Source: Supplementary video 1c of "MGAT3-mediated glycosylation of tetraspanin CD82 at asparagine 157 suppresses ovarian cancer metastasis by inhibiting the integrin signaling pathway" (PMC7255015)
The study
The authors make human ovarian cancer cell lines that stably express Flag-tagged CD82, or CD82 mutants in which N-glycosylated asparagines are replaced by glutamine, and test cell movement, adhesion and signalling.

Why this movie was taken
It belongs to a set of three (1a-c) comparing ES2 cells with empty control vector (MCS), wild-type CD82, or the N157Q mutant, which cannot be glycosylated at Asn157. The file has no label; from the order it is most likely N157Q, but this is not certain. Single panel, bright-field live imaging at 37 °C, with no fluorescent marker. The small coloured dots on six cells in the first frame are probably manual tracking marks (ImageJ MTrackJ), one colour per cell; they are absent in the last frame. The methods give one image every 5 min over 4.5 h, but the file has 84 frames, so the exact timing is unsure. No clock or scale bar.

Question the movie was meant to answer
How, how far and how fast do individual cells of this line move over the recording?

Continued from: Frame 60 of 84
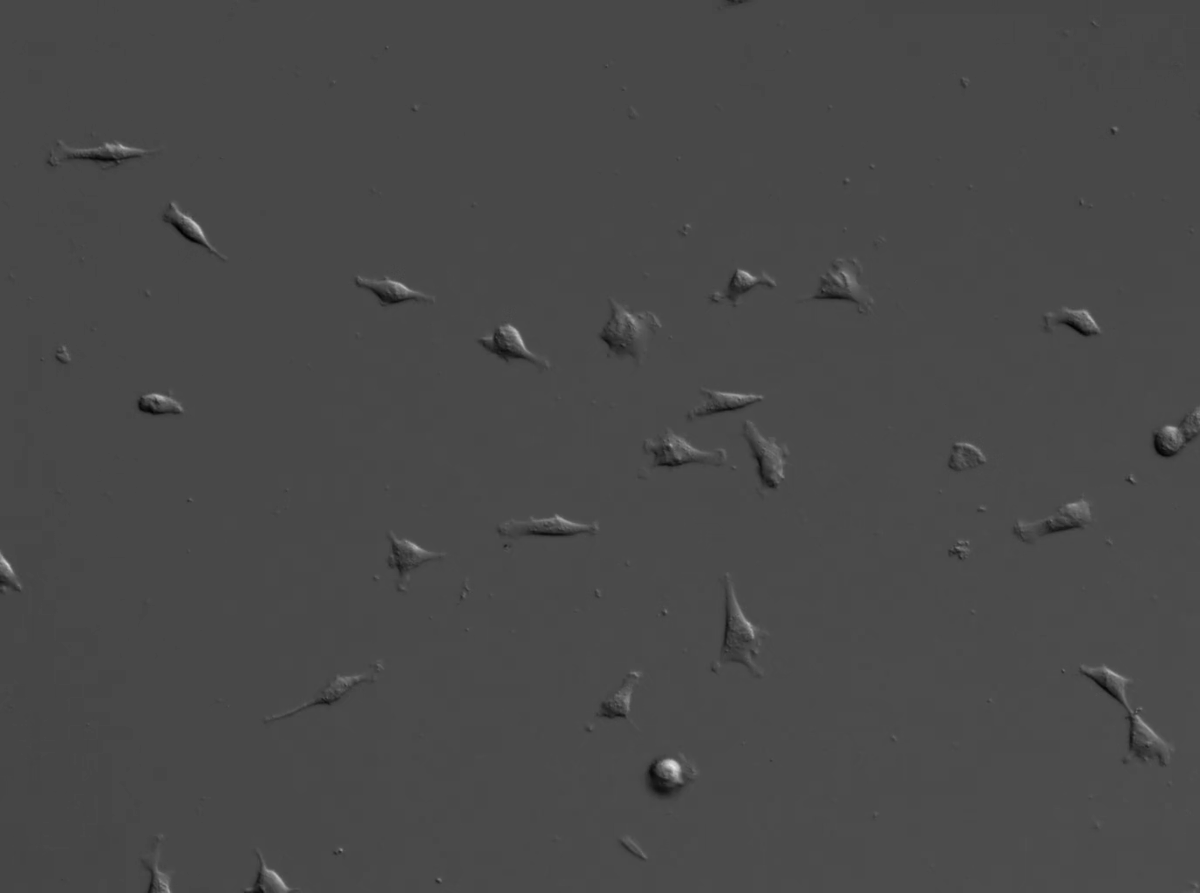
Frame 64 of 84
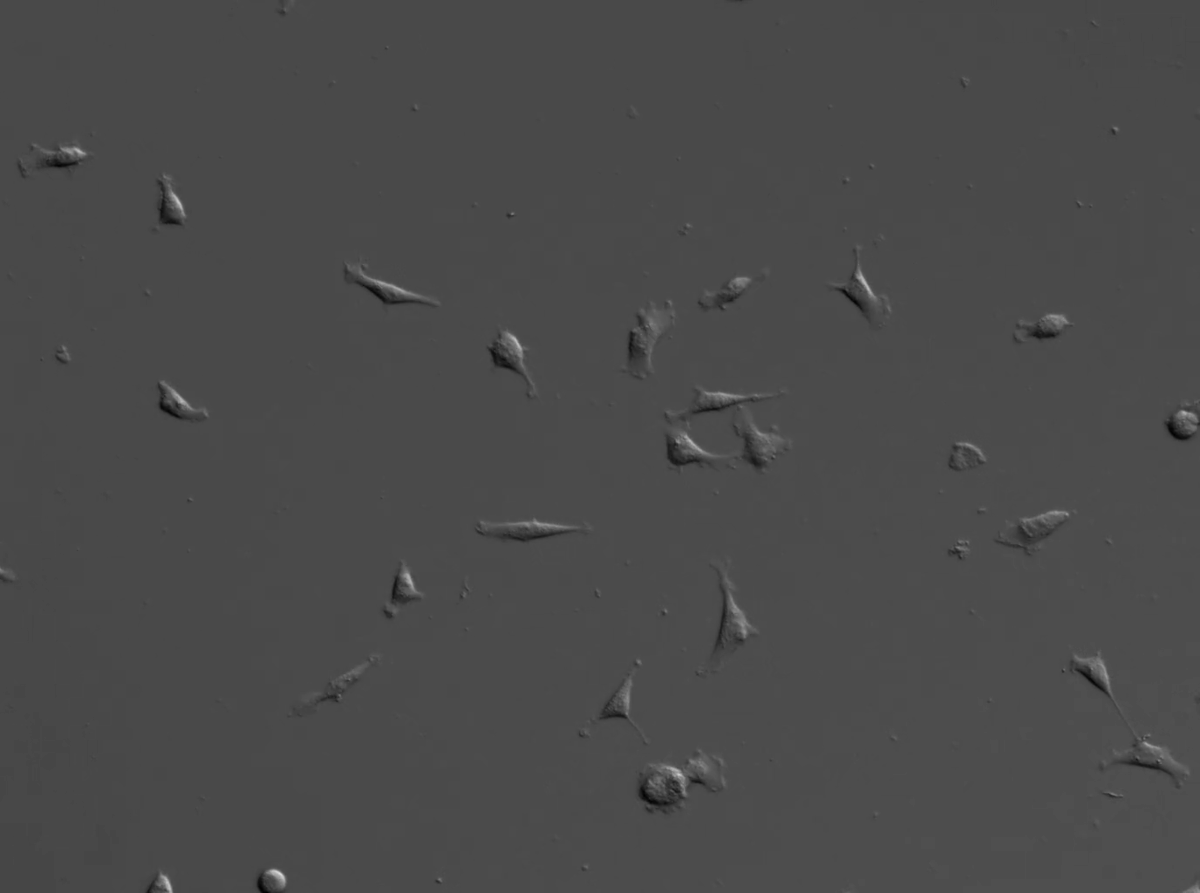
This stretch repeats frames 7-10, so the stretch-and-release steps are the same ones seen again. The untracked upper-left cell, which had mostly been lengthening, loses its long tail by frame 63 and its shortened body moves left; the tracked cell below it pulls in its tail by frame 61 and climbs. The lower-left tracked cell withdraws its side processes, compacts by frame 62 and shifts down before spreading again, so releasing competing adhesions probably lets it change course.

The lower-right pair pulls apart until its neck is a long, thin strand, still unbroken. Three central cells extend processes until they touch in a ring.

The bright lower cell does not form two equal round daughters: by frame 63 it flattens, becomes granular and has a lobed sheet beside it, so re-spreading or two overlapping cells fit better than mitosis. The cell at the lower edge rounds up within one frame. The first pass showed it cleave about six frames after rounding, so this is mitotic entry, when in other cells CDK1 drives loss of kindlin and so dismantles focal adhesions (PMC9106588). The right-edge sphere stays single.

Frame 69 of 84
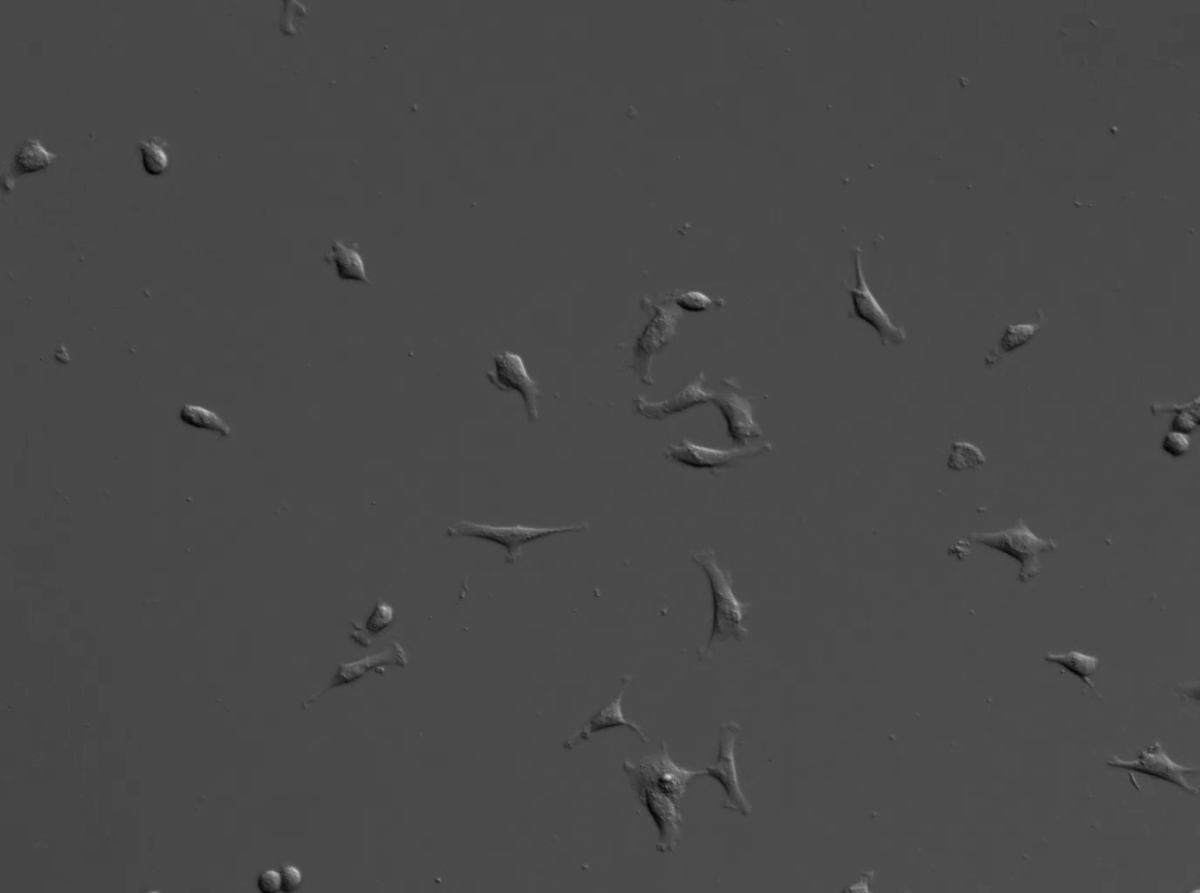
The same two divisions noted at frame 13 pass again here, not a second pair, because these frames repeat frames 11-15. The lower-edge and right-edge cells are each single in frame 66 and a pair of round daughters by frame 67, and both pairs are still rounded two frames later. The right-edge cell had been round since the opening frame, at least twelve frames, while the lower-edge cell was round for only six, so cells cleaving at the same moment had been rounded for very different times. The bright lower cell does not divide visibly; it ruffles by frame 66 and spreads into a many-lobed cell, linked by a thin process to a neighbour that has become a spindle. This fits re-spreading better than mitosis.

The lower-right pair's strand gives way in frame 69 and the upper cell shortens away, as if taut. In the upper left, the stretched tracked cell draws in its tail by frame 67 and its body moves up and left, while the climbing cell above compacts. Other cells spend shape change without travel: a left-central spindle stretches both ways and sprouts a side process, and one on the right becomes multipolar, probably through competing fronts. The central ring opens as two cells overlap into an arch and the third slides beneath.

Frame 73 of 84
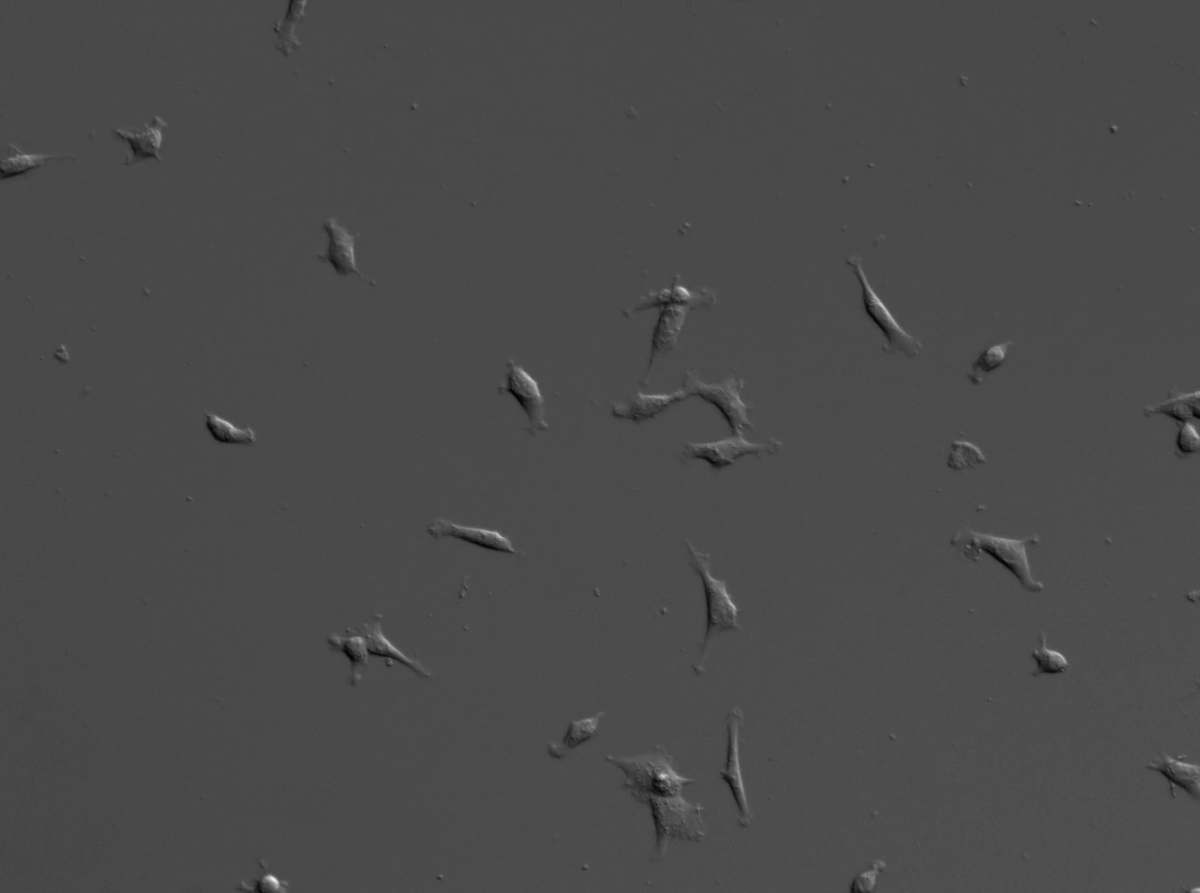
In this repeat of frames 16-19, several cells stuck between competing fronts again break the deadlock by giving up an arm, and travel follows. The left-central spindle draws in its right arm and side process from frame 70 to 72, and its shortened body shifts left, as expected if myosin II tension released those adhesions. The three-pointed sixth tracked cell compacts within one frame, then crawls down and left. The vertical spindle right of the bright lower cell withdraws its lower end, then re-extends it, with little net gain.

The thin process joining the bright lower cell to that spindle gives way by frame 72. The spindle narrows and straightens, while the bright cell spreads into two broad lobes with a waist, so two overlapping cells again seem possible.

Contact does not stop movement: the oval lower-left tracked cell descends onto the spindle, whose old tail retracts as it extends down and right. At the lower edge, one daughter has already flattened into a lobed sheet by frame 71, while its sister stays round and only puts out small processes by frame 73. Sisters from one division therefore re-spread out of step.

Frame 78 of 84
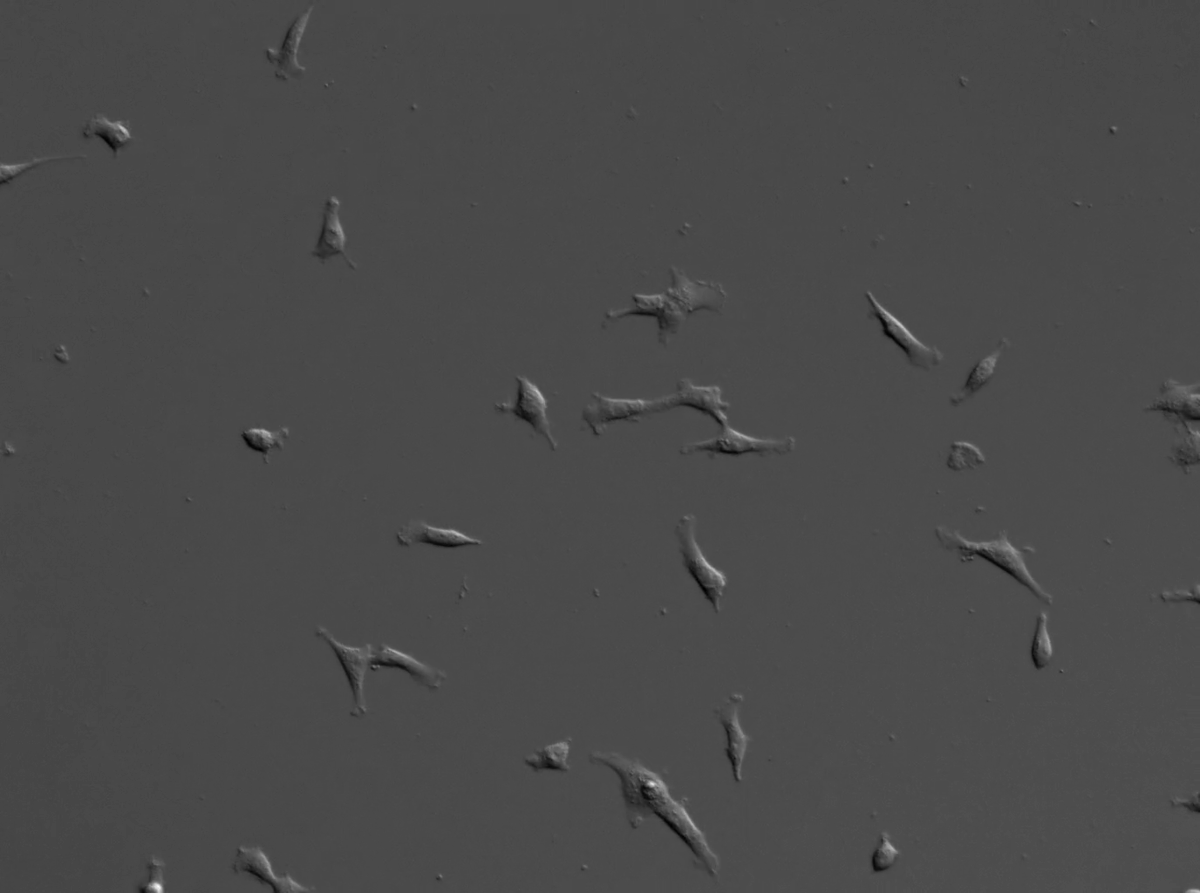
Adhesion release at the rear again turns stretch into travel, in frames that repeat 20-24. The spindle just below the central arch stays anchored at both ends until frame 76, then loses its lower tail by frame 77 and its shortened body moves up, probably under myosin II tension. The spindle near the lower edge likewise shortens from below with a smaller gain. The left-central spindle keeps its leftward heading, so that persistence followed its earlier release.

The multipolar cell above the arch withdraws its lower tail by frame 76 but spreads sideways, gaining little ground. The arch lengthens as its left cell crawls away, still joined. In the lower-left pair, the oval cell becomes a spread, three-pointed cell, while its neighbour drops its upper arm by frame 78 and shifts right.

The bright lower cell's two lobes merge into one long diagonal axis, which by itself could be a single repolarising cell or two overlapping ones. At the lower edge, the sister that stayed round lengthens in frame 74 and is broadly lobed by about frame 76, and the visible right-edge daughter is spread by then too. They re-adhere roughly seven to nine frames after cleavage, against about four for the first sister and three or four for the daughters that divide later in the recording.

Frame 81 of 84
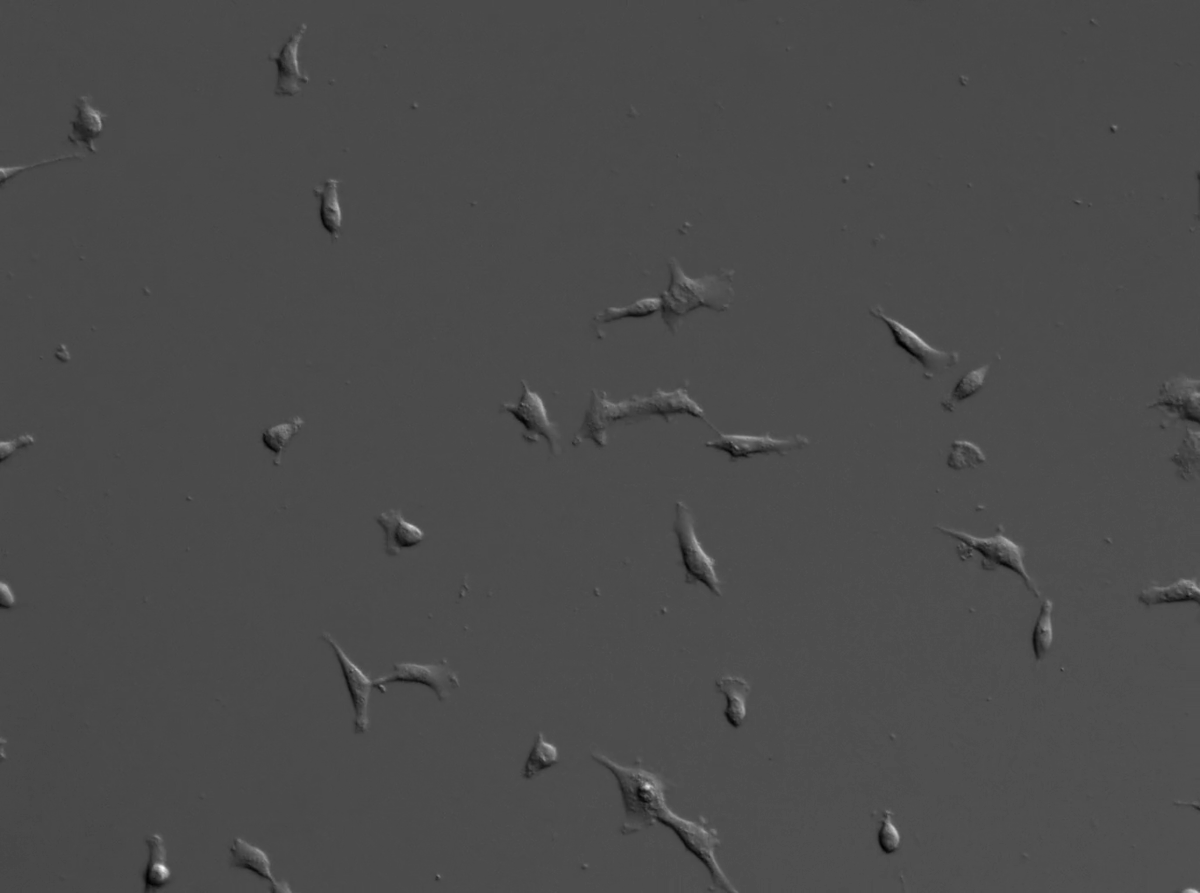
Rear release turns stored stretch into quick steps, seen here a second time because these frames repeat 25-27. The left-central spindle holds its narrow tail through frame 79, then loses it by frame 80; its body rounds up and moves left behind a broad, thin lamella. This fits myosin II contraction freeing rear adhesions while actin keeps the front spread. The spindle near the lower edge does the same a frame later, and this time gains clear ground upward, whereas its earlier shortening gained little. The upper cell left of centre also draws in its lower tail and shifts up.

Contacts yield to diverging crawling. The central arch's junction with the spindle below thins from a broad contact to a thread by frame 80 as that spindle slides right, but the thread has not broken. The lower-left pair's join narrows similarly.

The "multipolar cell" above the arch now shows a spindle joined to a broad cell by a narrow neck, so it was probably two overlapping cells. The bright lower cell regains a waist. The first pass showed this waist drawn out into a long strand between two bodies, so the two-cell reading holds.

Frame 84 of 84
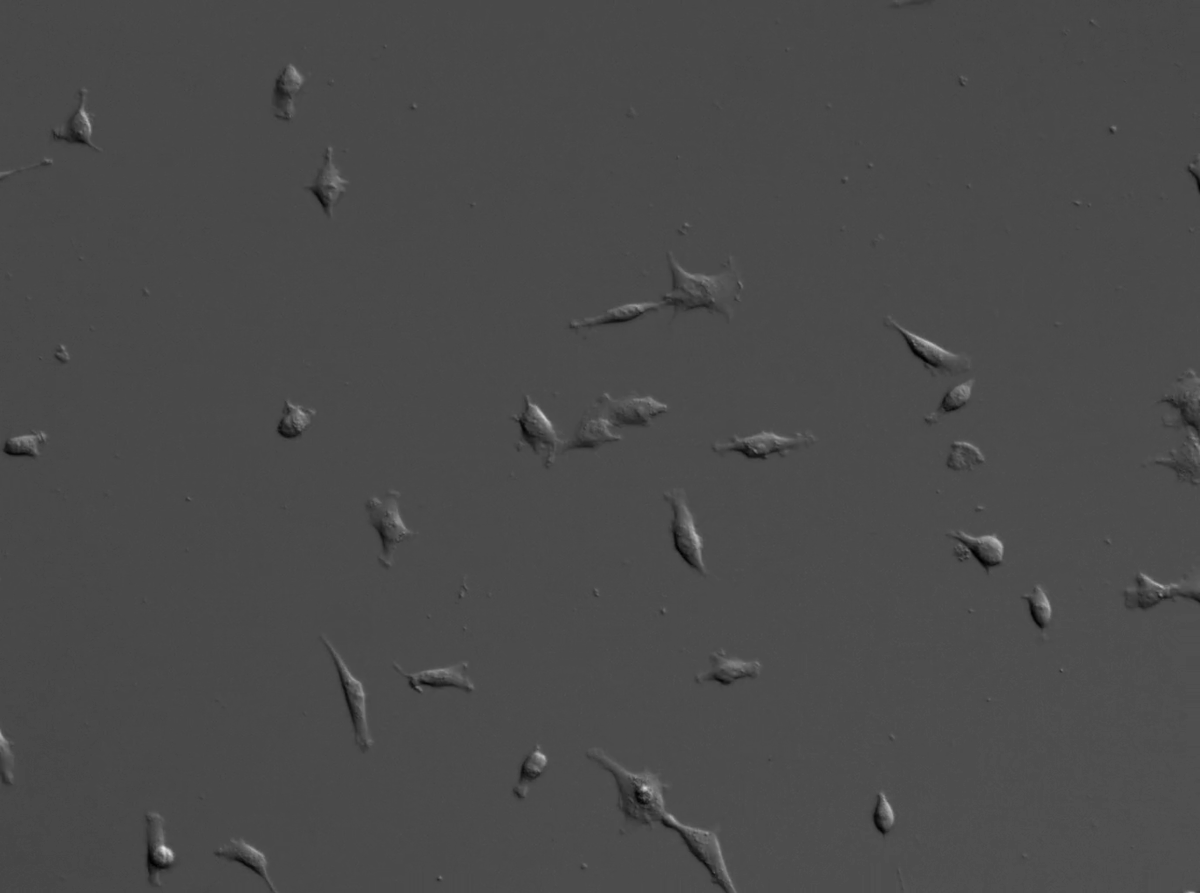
Diverging cells break the contacts they were stretching, and several shorten as tension is released; the last frames repeat 28-30, so the movie ends partway through the replay. The central arch's thread to the spindle on its right gives way by frame 82; the arch recoils leftward and separates into two overlapping lobes, the left one reaching the neighbouring cell. At the right, a long process detaches from the cell below by frame 83, and by frame 84 its owner has drawn up into a compact, nearly round body. The first pass showed this cell as a smooth sphere one frame later and as two daughters by frame 38, so the retraction is mitotic entry, in which losing adhesions probably also freed the process. The lower-left pair separates in frame 84.

The spindle near the lower edge keeps moving up behind its broad front, then spreads into two opposed ends almost at right angles to its course. The left-central cell also gains ground before becoming many-cornered, so a step can end in lost polarity. The bright lower cell's waist sharpens into the neck from which the long strand between two cells was later drawn in the first pass.

The movie thus shows intermittent, individually directed crawling; any effect of CD82 glycosylation needs comparison with the other two movies.

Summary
ES2 cells crawl individually: a front extends, the cell stretches, the tail releases and the body jumps forward, probably through actin protrusion and myosin II contraction against integrin adhesions. Cells with competing fronts stretch or jitter until one process gives way. The sixth tracked cell jittered until about frame 15, travelled lower-left, then turned sharply by frame 45.

The unique recording is 54 images, fitting 4.5 h at 5-min intervals. Frames 55–84 replay frames 1–30 without tracks, so they add no events; both companion movies also restart.

On that timing, five divisions finished at about 1 h (two cells, frame 13), 3.1 h (frame 38), 3.8 h (frame 47) and 4.3 h (frame 53). Daughters began to re-spread 15–45 min after cleavage, sometimes out of step with their sister. Meanwhile links stretched and broke, and cells often overlapped.

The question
The movie answers it for six chosen cells. They moved in intermittent steps with no shared direction, keeping headings for many frames but with turns and stalls. From frame 1 to 45 (about 3.7 h) they ended roughly 2–4 body lengths from their starts, or about 0.6–1.1 net body lengths per hour. Their frame-by-frame paths were strikingly alike, about 5–5.6 body lengths, so they differed mainly in straightness: net distance was 75% of path in the lower-left cell but 39% in the sixth. Path lengths include some marking jitter. Without a scale bar, I cannot give µm/h.

Over the same 45 frames, and assuming equal magnification and interval, six marked cells in the first companion movie (probably vector) had a median net distance about 10% shorter, and those in the second (probably wild-type CD82) about half. That ranking would fit N157Q losing CD82's restraint, but the labels are inferred and one field per line cannot establish it.

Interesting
1. Cells stayed round for very different times before cleavage: about 30–35 min in three (frames 7–13, 31–37, 46–53), 75 min in one (32–47) and at least 60 min in the right-edge cell, already round at the start. Delayed chromosome alignment is possible. The durations are fairly certain, the cause is a guess. Image labelled chromosomes, with and without a spindle-checkpoint inhibitor.

2. One daughter pair became a crescent and separated only in frame 54, about 80 min after cleavage. Opposed crawling may have broken a late bridge, but in HeLa cells tension on the bridge delays abscission (PMC9730121), so pulling could also explain the wait. I am moderately sure they were joined. Label tubulin and midbody proteins, then reduce traction with a myosin II inhibitor.

3. Tracked cells reached neighbours and overlapped them without lasting arrest (frames 20, 40–50), suggesting weak contact inhibition of locomotion. Cancer cells usually keep this response among themselves (PMC2927909), so it deserves testing. Overlap is clear, its mechanism is not. Score collisions in all three lines, image contact adhesions, and re-express CD82 at matched surface levels to test whether its glycosylation matters.

